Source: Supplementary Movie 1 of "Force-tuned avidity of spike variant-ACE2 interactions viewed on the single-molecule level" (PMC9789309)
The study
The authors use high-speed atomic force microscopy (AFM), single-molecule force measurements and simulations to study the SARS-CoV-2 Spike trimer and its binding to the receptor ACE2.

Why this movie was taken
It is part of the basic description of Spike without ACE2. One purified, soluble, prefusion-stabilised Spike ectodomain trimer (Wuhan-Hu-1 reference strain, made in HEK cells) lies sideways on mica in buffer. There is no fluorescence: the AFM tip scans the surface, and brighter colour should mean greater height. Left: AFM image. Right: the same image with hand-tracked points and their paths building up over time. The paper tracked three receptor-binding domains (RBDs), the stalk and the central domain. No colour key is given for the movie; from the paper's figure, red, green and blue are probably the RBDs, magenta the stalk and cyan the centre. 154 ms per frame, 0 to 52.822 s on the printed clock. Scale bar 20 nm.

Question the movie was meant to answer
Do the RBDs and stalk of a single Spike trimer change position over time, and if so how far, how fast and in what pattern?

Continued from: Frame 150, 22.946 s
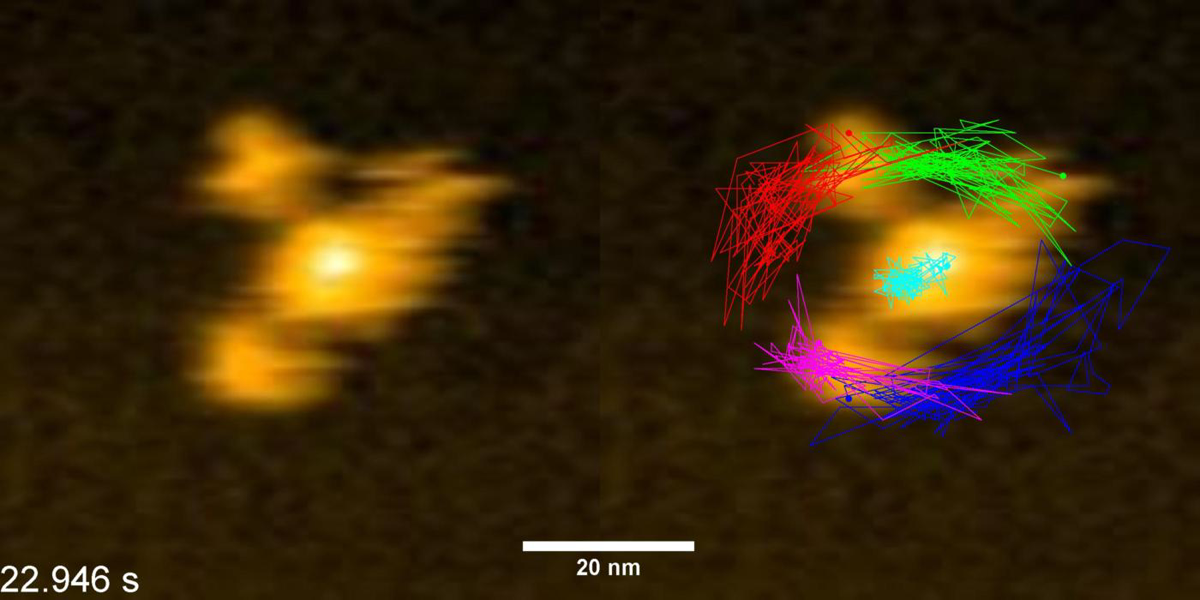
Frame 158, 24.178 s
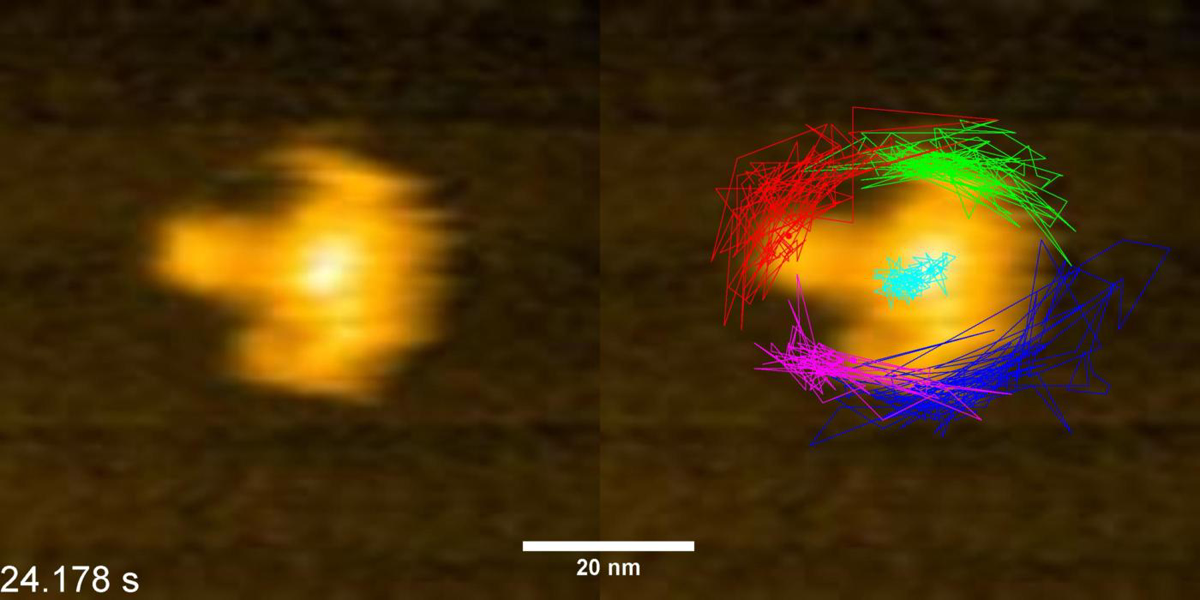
Spike's first RBD makes a quick round trip through its neighbour's sector while the trimer briefly compacts and reopens, strengthening the case for flexible tethers. By 23.100 s this RBD has swung about 17 nm and lies beyond the neighbouring RBD. The two appear as separate prongs, so here at least they are distinct parts. At the same time the far lobe and presumed stalk pull into one thick arm merged with the core.

At 23.408 s Spike breaks into bands and a bright scan line crosses it, then at 23.562 s it is a compact bar with the outer parts folded against the core. The tip may have pushed them in, since the background is also disturbed, so this collapse is not clean evidence of spontaneous closing.

Arms reappear by 23.716 s. The first RBD, after streaking at 24.024 s, is now a rounded lobe about 15 nm from the core in its usual sector, while the neighbour and the presumed far lobe are broad shoulders. The presumed stalk remains unresolved. The core peak ends within 2 nm of its start, so Spike recovered without rolling or lasting damage visible here.

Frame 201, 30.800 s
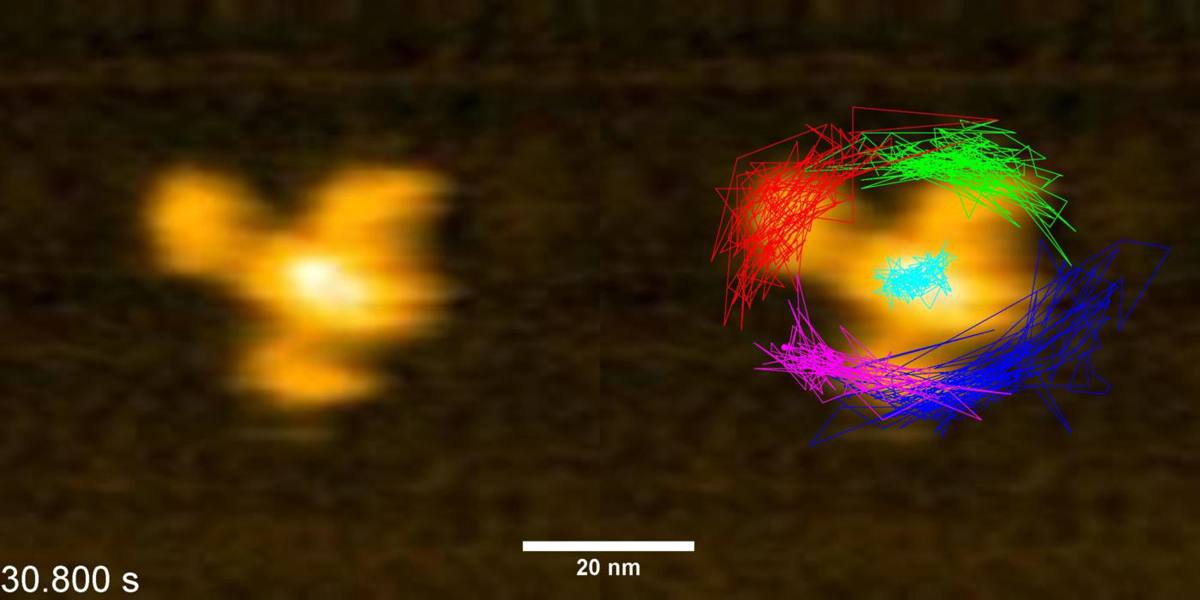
Spike's outer parts are now revisiting space they have already explored. Over 6.6 s their tracks fill in but their outer limits barely grow, and the core stays within a patch about 9 nm wide. This fits thermal motion held in by tethers, though hand-tracking can build in some of this pattern by assigning lobes according to their sector.

Spike is most open at 26.026 s, when four outer parts show at once: the first RBD as a thin arm with its tip about 25 nm out, its neighbour as a bent arm, the far lobe opposite, and a short knob where the stalk is expected. The neighbour lies about 17 nm out at 25.256 and 26.334 s, joined to the core only by streaks, then becomes a bent arm at 28.644 s and a thick lobe by 29.722 s. The first RBD folds against the core by 28.644 s, breaks into bands, and re-forms now as a rounded lobe about 16 nm out on a neck.

The far lobe streaks out to about 25 nm at 26.334 s. Only one lower lobe shows now, and the stalk's marker seems to sit on bare mica, so the far lobe may be folded against the core, whose peak is elongated on that side.

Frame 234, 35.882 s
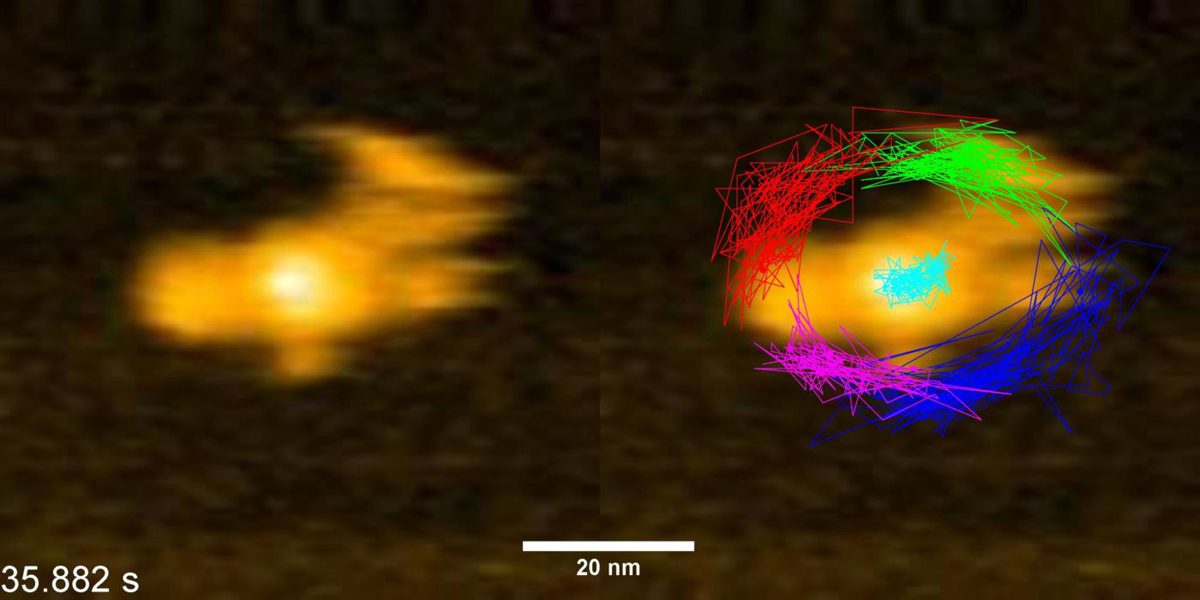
Spike opens from a compact shape into its clearest layout for a while, with four outer parts visible at once around the core at 35.112 s. From 31.724 to 34.188 s the core has a broad shoulder on the far lobe's side and a thick lower lobe. At 34.496 s an arm shoots out on that side to about 25 nm; Spike is compact again one frame later, and from 34.804 s the far side is extended once more. At 35.112 s this arm is centred about 18 nm out, and only a thin arm, presumably the stalk, remains below. The far lobe was therefore probably folded against the core, as suspected, or overlapping the stalk.

The first RBD folds in, swings toward the stalk by 32.494 s, returns by 35.112 s, and now swings stalkward again, its tip staying 14–23 nm out, like a domain pivoting on a tether. Its neighbour, a rounded lobe almost cut off from the core at 35.112 s, is now streaked out to about 25 nm, probably moving during the scan. Streaks beside it may be the far lobe, so their boundary is lost again. The stalk shrinks to a stub, perhaps tucked under the core. The core peak shifts about 7 nm, then partly back, within its earlier rocking range.

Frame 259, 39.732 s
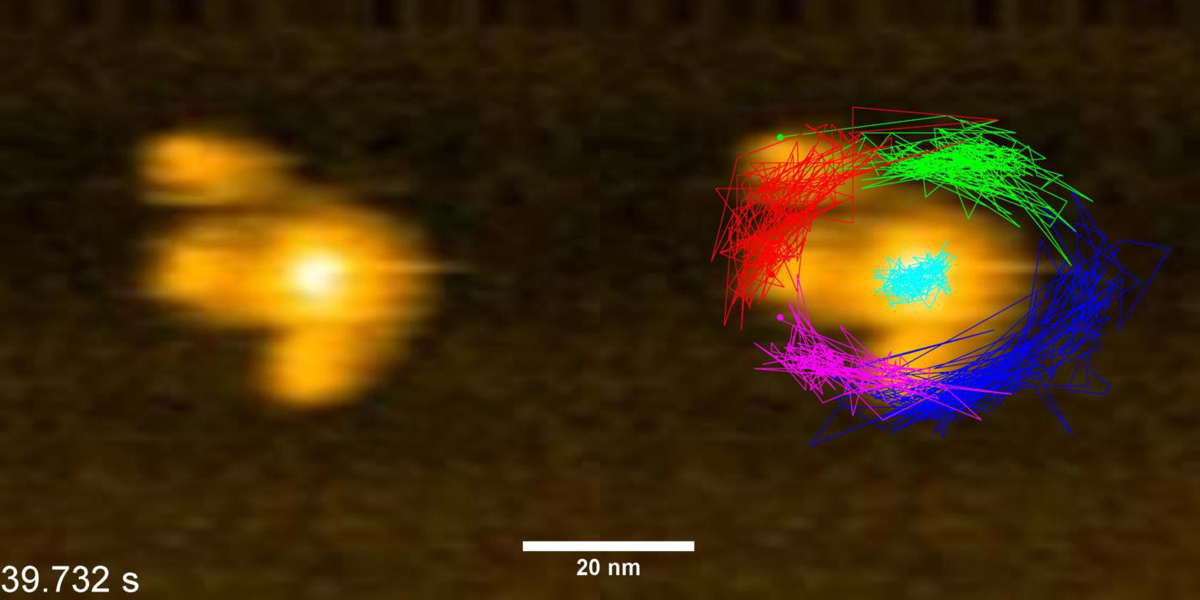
Spike's neighbouring RBD appears to make its longest swing so far, although part of it may be mistaken identity. After folding into the body at 36.498 s, it re-forms on a neck by 37.114 s and is marked about 23 nm out near the far lobe's sector at 39.116 s. It is back in its own sector at 39.270–39.424 s, stands upright and streaked at 39.578 s, and now lies a similar distance out beyond the first RBD, nearly 40 nm across in about 0.6 s, including a last step of roughly 20 nm. Passing through these positions in order suits one domain on a loose tether. Alternatively, the new arm is the first RBD, and the lobe below it, which carries both the first RBD's and the stalk's marks, is the stalk; the neighbour would then be folded in.

The far lobe reaches about 19 nm at 38.500 s, then its arm is lost while the lower lobe thickens, so it probably swung down over the stalk's usual place. It could instead be the outer knob at 39.116 s.

The core rocks only 3–5 nm, so rolling cannot explain these swaps of position.

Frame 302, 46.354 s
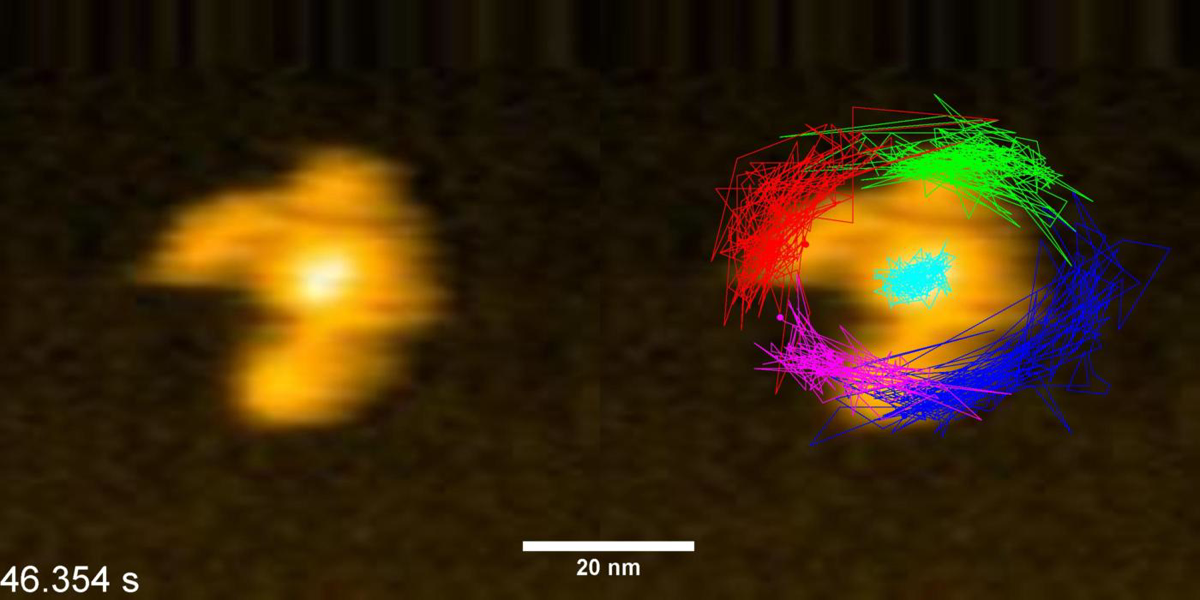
Spike's neighbouring RBD comes back from its long swing within one frame, by 39.886 s, so that trip was brief and reversible if its identity was right. It then pivots in its own sector: a forked streak, an arm about 21 nm out toward the far lobe's side at 41.888 s, upright at 43.120 s, and a knob on a streaked neck at 45.276 s. Now it is a short shoulder about 12 nm out, consistent with a tethered domain moving thermally.

The first RBD is a rounded lobe, then breaks into three bands at 44.198 s. A thin arm at 45.276 s, rooted in the lower lobe, may be this RBD or the stalk; now the RBD curves from its neighbour's base.

A single lower lobe persists in the sampled frames, probably the far lobe, the stalk or both overlapping. The stalk's marker stays at exactly one spot throughout, often on bare mica, so it reports no stalk position here, and its overlap with the first RBD at 39.732 s was not evidence of identity. The core rocks by about 4–5 nm.

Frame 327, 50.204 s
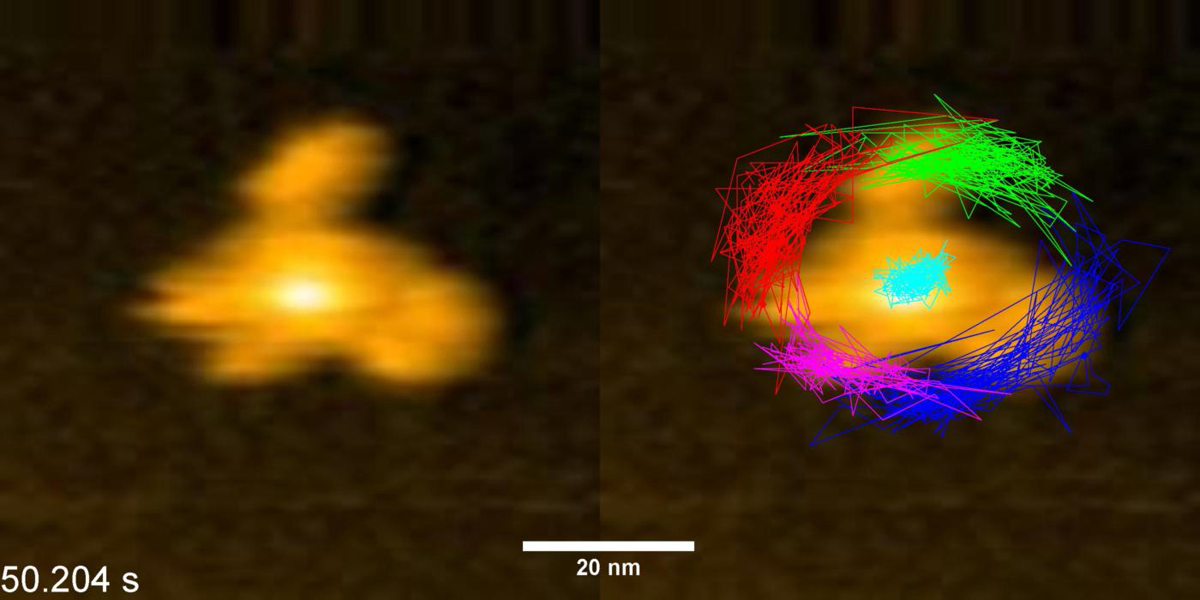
Spike spreads back into a four-armed layout after its far lobe makes a quick trip away from the presumed stalk and then a second one. From 46.970 to 48.356 s one lower lobe predominates. It nearly parts from the core at 48.356 s, centred about 14 nm out. One frame later the lower side is empty and a lobe is marked about 21 nm out on the far side, roughly 80° round; by 48.818 s the lower lobe is back. The lower lobe is therefore probably the far lobe, covering or hiding the stalk, and it crosses this arc faster than the frames can follow. By 49.588 s the base has broadened, and now a notch divides it into a large lobe, about 16 nm out on the far lobe's side, and a short stub, presumably the stalk.

The first RBD, a knob about 19 nm out on a broad neck at 46.970 s, merges with the body, streaks, and is now a pointed arm. Its neighbour ranges from about 10 to 19 nm and now sits on a narrow neck. The core rocks only 4–5 nm, and the tracks' outer limits do not visibly grow, consistent with tethered motion.

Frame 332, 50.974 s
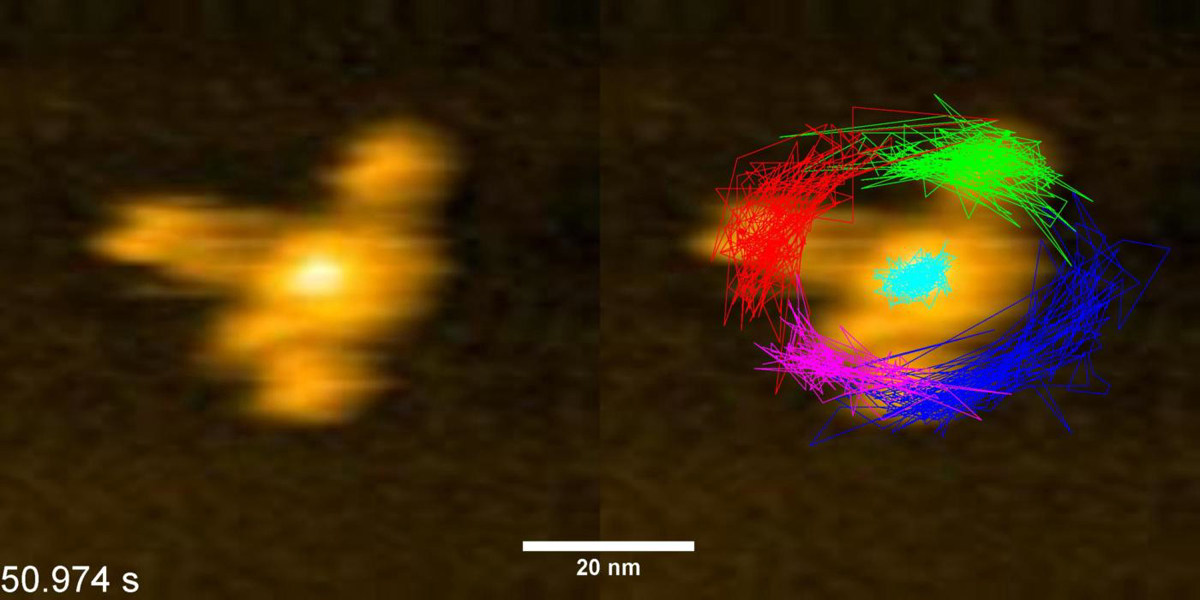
Spike's far lobe crosses back over the stalk in one frame, ending its latest stay on the far side. Its side alternates between a rounded lobe and streaks until 50.666 s, then becomes a thin arm about 20 nm from the core at 50.820 s, with one scan-line streak reaching about 30 nm. Now that side is empty, and a lobe sits behind a groove below the core, about 20 nm from the arm's last position. A short stub remains beside it where the presumed stalk lay, so the new lobe is more likely the far lobe than the stalk, though the stalk could have stretched out while the far lobe folded in. The lobe also crossed this arc within a frame at 48.510 s, in the other direction. Fast crossings both ways suit thermal swings on a loose tether, perhaps with a push from the tip, and need no special grip on mica.

The first RBD folds in by 50.358 s, breaks into bands at 50.666 s, and reopens as an arm about 20 nm out. Its neighbour pivots about 9 nm toward the side the far lobe vacated, while the core rocks only 3–4 nm.

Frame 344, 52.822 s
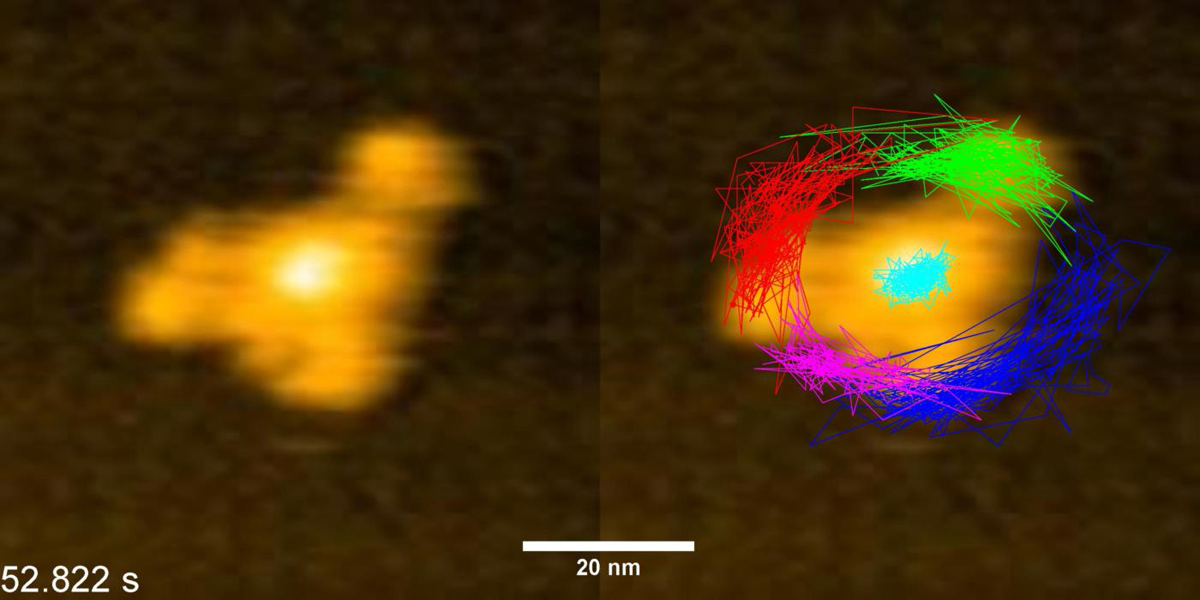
Spike's far lobe makes more quick trips around the core and ends reattached, still behaving like a loosely tethered domain. It folds in by 51.590 s, shows as a detached fragment below the core at 51.744 s, and at 51.898 s an arm appears about 20 nm out on the far side, with fainter streaks below. By 52.206 s it is a knob below cut off by a dark gap, at 52.514–52.668 s a streaked fragment, and now a broad lobe about 12 nm from the core.

The first RBD curves beside its neighbour at 51.590 s, then appears about 18 nm away on the stalk's side by 52.514 s. The separate stalk stub is lost, so this arm could include the stalk. The neighbour stays on a narrow neck.

The core rocks about 5 nm and ends near its start. Over the movie, Spike's outer parts explore overlapping sectors around a steadier core, but lost identities and undersampling leave individual swing rates uncertain.

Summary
The Spike trimer works as a compact fusion core carrying flexible parts: three RBDs that can reach for ACE2, and a hinged stalk. In this movie, the presumed parts swing, fold in and stretch out around a core that rocks within about 10 nm. The far lobe nearly parts from the core at 4.466 s but is back in contact by 4.928 s; at 18.788 s it is cut off by a dark gap, with its mark about 30 nm out, and is linked again one frame later. Such near-separations always reverse, so the parts behave as tethered. Spike compacts at 23.562 s, possibly pushed by the tip, and reopens by 23.716 s. Four arms show at 26.026, 35.112 and 50.204 s. The neighbouring RBD makes an unusually long swing at 39.732 s and is back one frame later, and the far lobe crosses about 80° and returns between 48.356 and 48.818 s. Spike ends still spread at 52.822 s. Thermal motion, modified by mica and tip, probably drives this.

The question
Partly. The outer parts clearly change position: compare 0.000, 9.394, 19.250, 39.732 and 52.822 s. Presumed RBD tips usually lie about 11–23 nm from the core point. Their marks move about 6–8 nm per 154 ms frame on average (roughly 40–55 nm/s, or 17–27° per frame), close to the 48 nm/s and 20° reported for Wuhan Spike on mica (PMC13528683). About a fifth to a third of steps exceed 10 nm, so true speeds are undersampled. The pattern is back-and-forth wandering in preferred, overlapping sectors. The stalk's track is densest in a smaller patch, but its mark stays at exactly one spot from about 39.3 to 49.4 s, on bare mica in almost half of those frames, so its relative stiffness is not established; in another Spike movie from this study the stalk's mark sweeps a wide arc. Hand-assigned identities (especially at 5.852 and 39.732 s) may create some jumps and some confinement. Up and down RBD states cannot be assigned.

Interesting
First, outer lobes reach 20–25 nm, long for an RBD hinge alone; other Spikes filmed for this study reach similarly far. More of S1, including the N-terminal domain, may loosen on mica, or the trimer may sample a more open prefusion form. Mica alone does not force opening, since a glycan mutant favouring down RBDs stays closed on it (PMC13528683). I have moderate confidence in the reach and low confidence in the cause, because tip broadening adds length. Compare Spike with RBDs disulfide-locked down, with RBD-specific Fab labels, on softer supports.

Second, one side of Spike breaks into bands within a frame (14.168, 44.198 and 50.666 s), suggesting a domain visiting several positions faster than the scan. I am fairly sure of fast motion, unsure whether it is spontaneous. Scan single lines repeatedly, varying tip force and scan direction.

Third, the presumed RBDs seem unequal: the far lobe roams furthest and takes the longest steps, overlapping the stalk's sector. This could reflect different RBD states or simply which subunit touches mica. Confidence is low for one molecule; track many labelled trimers in different orientations, with blinded assignment.

